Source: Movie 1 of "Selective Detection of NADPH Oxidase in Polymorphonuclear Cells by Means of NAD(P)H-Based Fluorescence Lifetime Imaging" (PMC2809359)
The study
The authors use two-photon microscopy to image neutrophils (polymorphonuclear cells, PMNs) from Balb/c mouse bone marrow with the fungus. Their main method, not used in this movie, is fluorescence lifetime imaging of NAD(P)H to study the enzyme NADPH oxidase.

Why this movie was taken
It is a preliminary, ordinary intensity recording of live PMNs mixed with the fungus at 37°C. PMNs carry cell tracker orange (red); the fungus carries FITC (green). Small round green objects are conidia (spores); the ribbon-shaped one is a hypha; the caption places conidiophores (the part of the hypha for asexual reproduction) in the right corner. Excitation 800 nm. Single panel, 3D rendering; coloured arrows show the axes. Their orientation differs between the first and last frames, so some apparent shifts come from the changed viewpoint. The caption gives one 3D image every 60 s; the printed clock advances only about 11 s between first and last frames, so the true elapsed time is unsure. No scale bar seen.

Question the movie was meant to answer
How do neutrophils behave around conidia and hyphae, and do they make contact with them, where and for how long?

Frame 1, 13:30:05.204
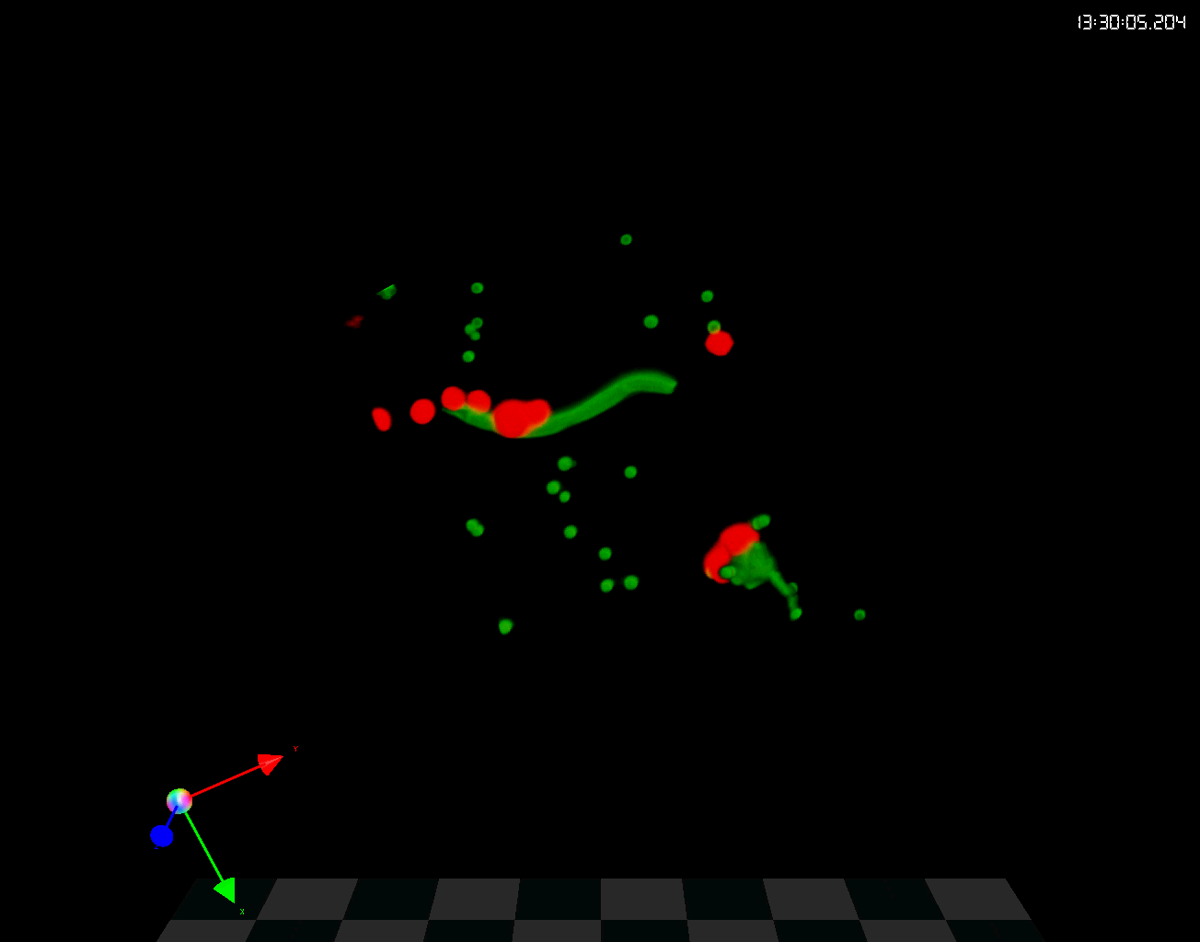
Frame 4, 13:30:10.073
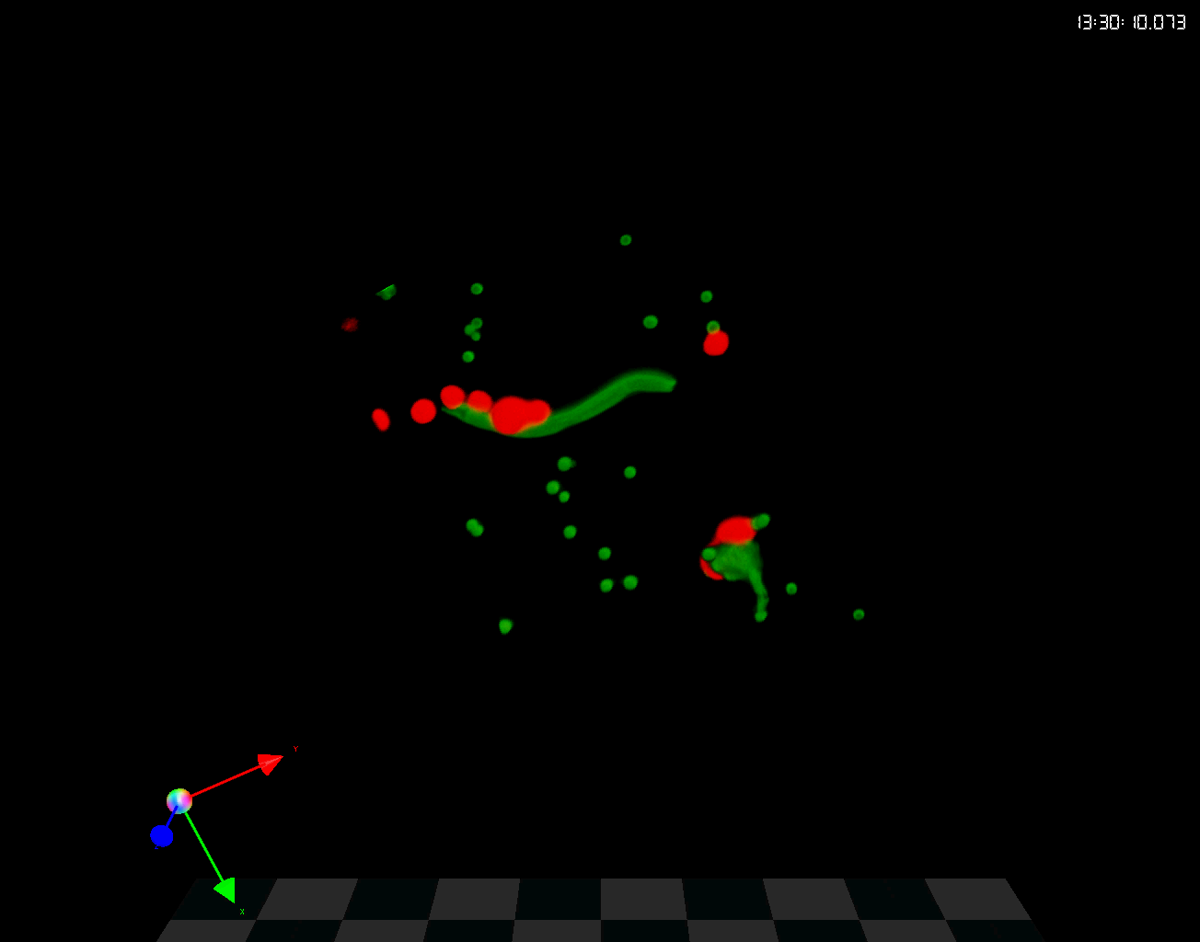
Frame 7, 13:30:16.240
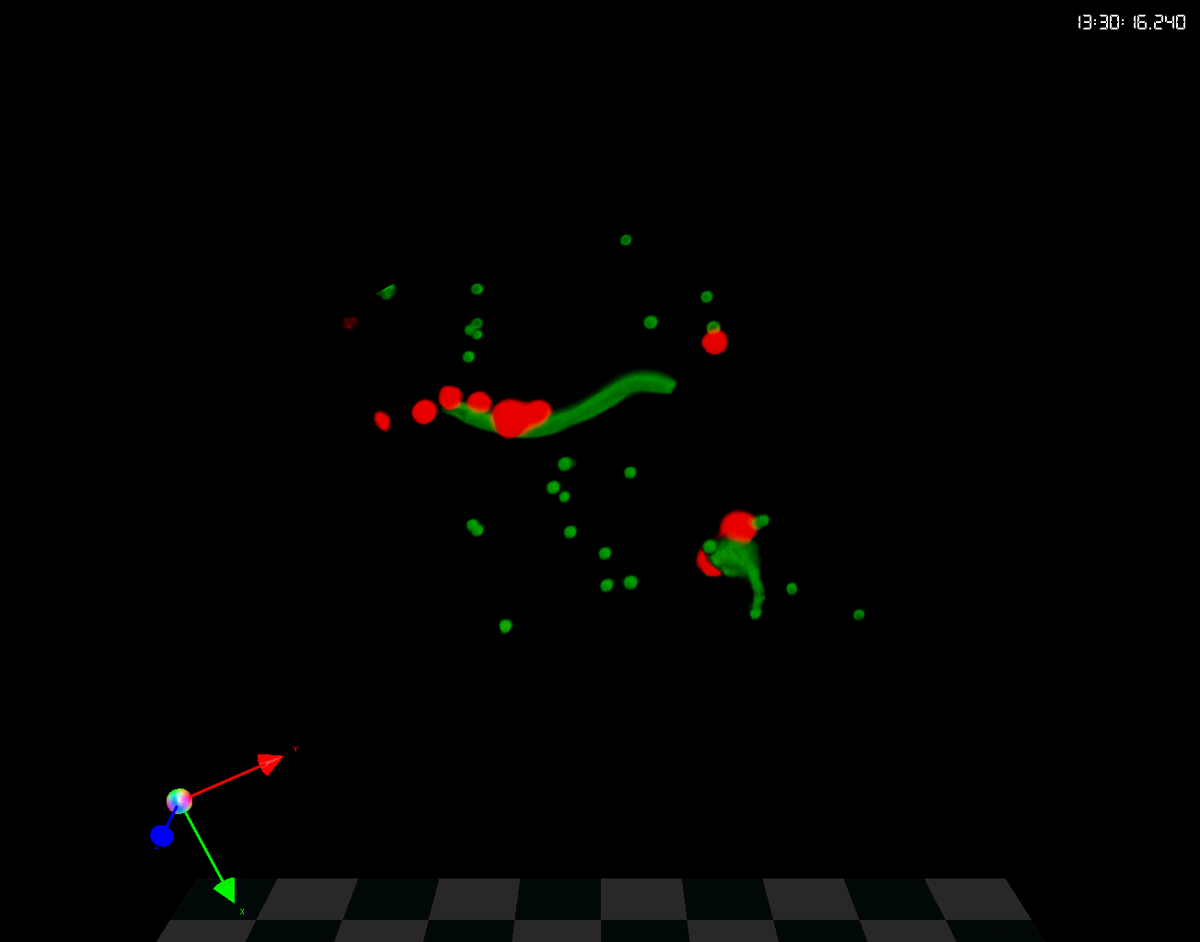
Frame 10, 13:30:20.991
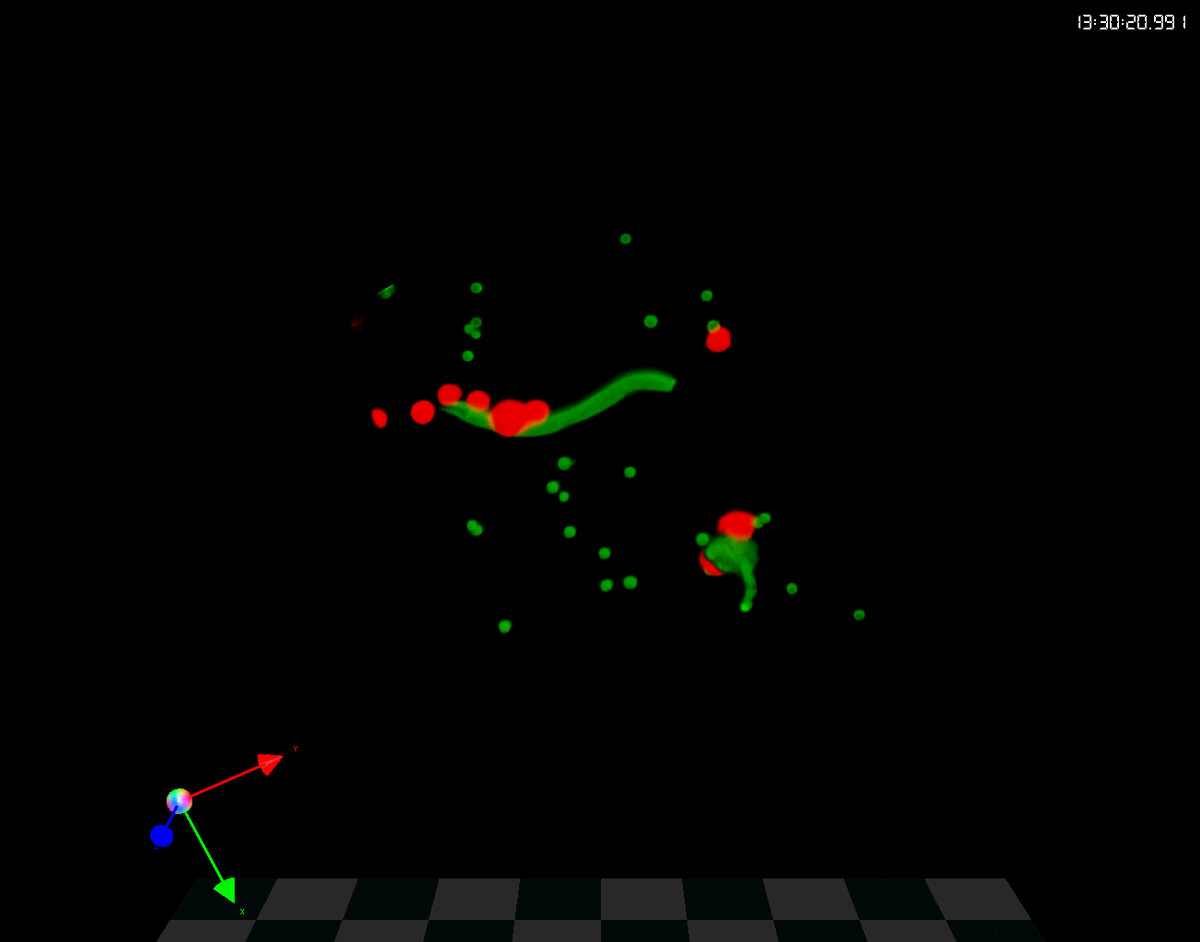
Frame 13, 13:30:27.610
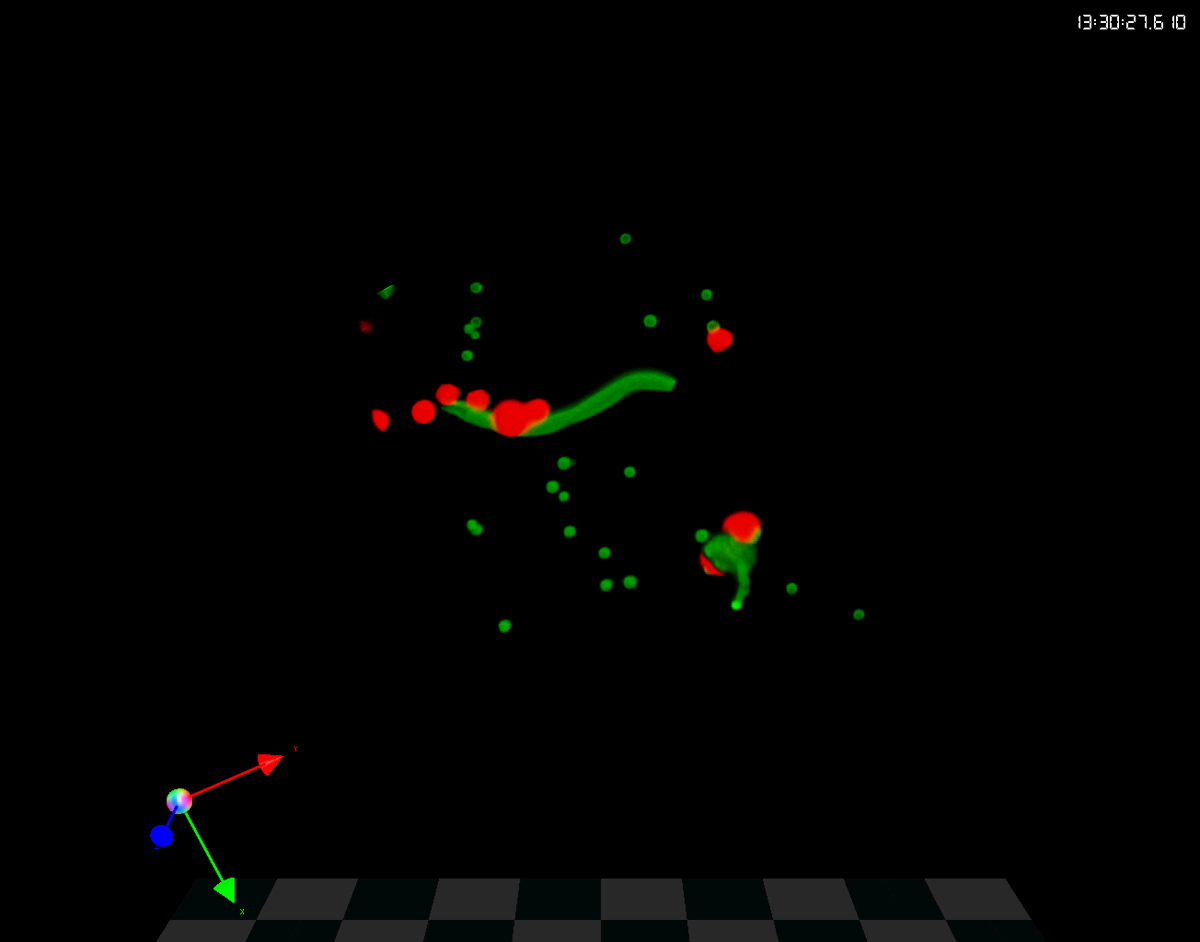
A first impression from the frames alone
Two PMNs may turn a fungal structure much larger than either cell. Seen: the stalk swings toward the lower PMN, fastest in frames 1-4 and then more slowly with one hesitation. The spore-sized bump and upper PMN turn in the same sense, while a conidium beside the stalk and the other free conidia stay put. The replay from a moving viewpoint shows the same turn. Known: adherent leukocytes can pull on bound targets with actomyosin. Inference: the PMNs grip opposite sides of the head, so unequal pulling could apply a torque. Reorienting a target too large to swallow might bring new wall or attached spores within reach. Passive tumbling of a loosely held piece is the main alternative. The free conidia do not fully exclude local flow, because they may be stuck down.

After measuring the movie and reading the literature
Fungal fragment turns over a stationary neutrophil
In the one example filmed, a fungal fragment attached to two mouse neutrophils turns by about 45 degrees and its free end moves out of the plane of the spores, while the lower neutrophil and 19 of 19 tracked free spores stay still; whether the neutrophils drive the turn is untested.

In this movie two neutrophils hold a lump of Aspergillus with a thin stalk, among free spores and a long hypha. What cannot be tested comes first: there is no fragment without neutrophils, no dead cell, no inhibitor and no flow tracer, and only one such fragment (1 of 1). The cause of the motion therefore stays open.

The motion itself is real. In frames 1-17 the head-to-tip line swings 44 degrees, quickly over three steps, then in fits with one reversal, and the head moves about 31 pixels. Nineteen of 19 free spores move at most 2.6 pixels, the hypha keeps its angle and the axis arrows do not change.

The second half of the file replays the same clock times from a moving camera, so each moment is seen from two directions. With the camera solved from the fixed spores, the stalk tip goes from about 25 to 45-53 pixels off the spore plane. The fragment is tipped as well as turned.

The lower neutrophil stays put. A spore inside it fits one fixed 3D point to 0.87 pixel over 15 time points; free spores fit to 1.7-4.2 pixels and the stalk tip misses by 18. The head closes on this point from 42 to 28 pixels in the first four frames, the fast phase, then keeps its distance while the turn goes on. The upper neutrophil stays 31-33 pixels from the head and rounds up. This looks like being drawn onto a planted cell and then pivoting, not like two cells pulling on opposite sides.

Several measurements speak against a driven turn. Without the first three steps the direction bias is only p=0.063 (p=0.008 with them), and turn steps follow neither the shape nor the movement of the upper cell. Thermal motion alone could turn a free body this fast, and a fast start suits a piece that has just settled. The frame interval is uncertain about 30-fold. I put neutrophil force as main cause at about 50%.

All six figures of the source paper were viewed and none shows this fragment; the caption mentions only contact. Five-hour germ tubes suggest a loose carried-over piece. The other movie holds no such object. The nearest papers opened are neutrophils pulling in oversized spherules and macrophages folding hyphae; an older paper probably from the same group was unavailable. What is left as new is one modest example of turning.

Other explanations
1) Passive tumbling or Brownian rotation on a loose contact, about 30%. FOR: a free sphere of 4-8 um radius would turn 14-39 deg rms per 60 s, or 2-7 deg per 1.7 s, against about 4 deg rms observed; after frame 4 direction is only weakly biased (p=0.063) and unrelated to cell shape. AGAINST: 3 fast same-direction steps coincide with the approach to the lower cell, which then plateaus.
2) Flow or settling relaxation, about 15%. FOR: fastest at the start; the immobile conidia may be stuck. AGAINST: the free end moves away from the conidium plane, which counts only if that plane is the floor; up is undocumented.
3) Fungal growth or bending, about 3%. AGAINST: head, bump and stalk turn together; the piece does not lengthen.
4) View change, drift or rendering, under 2%: 19 of 19 conidia fixed, arrows fixed, stereo consistent.
Time base: caption 60 s per stack, printed clock 1.5-3 s per frame; rates uncertain about 30-fold.

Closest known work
Nearest opened: PMC4466529. Human neutrophils push out, then pull in, Coccidioides endospores and oversized spherules, with frustrated phagocytosis; more than one cell may attack a spherule. Same: neutrophils move a fungal target too large to swallow. Differs: pipette-held, translation measured; no rotation in the passages read.
PMC8053999 (opened): macrophages fold engulfed hyphae by actin, myosin II, Dectin-1 and beta2-integrin. Same: mechanical handling of an oversized fungus. Differs: macrophages, internalised target, folding.
Left as new: one example of whole-body turning and tipping of a fragment held by two neutrophils, one of them stationary. The cause is not new knowledge because it is untested.
PMC1790725 (Behnsen 2007; tried, unavailable): probably the source's ref 41 (not verified); may already describe dragging of fungus.
PMC7184738 and PMC12256248 (abstracts only): neutrophil swarming on fungal clusters and hyphae; no turning stated.

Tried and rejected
- Camera or stage drift: rejected.
- Pure in-plane spin: rejected; the tip also leaves the plane.
- Both PMNs travelling with the fragment: rejected for the lower cell.
- Upper PMN as demonstrated mover: no support; turn steps unrelated to its shape or movement.
- Persistent directed drive throughout: p=0.063 without the first 3 steps.
- First camera model with a free principal point was implausible; replaced by a fixed image centre. Two starts gave different pivots but similar fit.
- Bump heights in late frames are noisy (hand-picked, image error up to 2.1 px) and not relied on.
- A last literature search was refused by the limit.

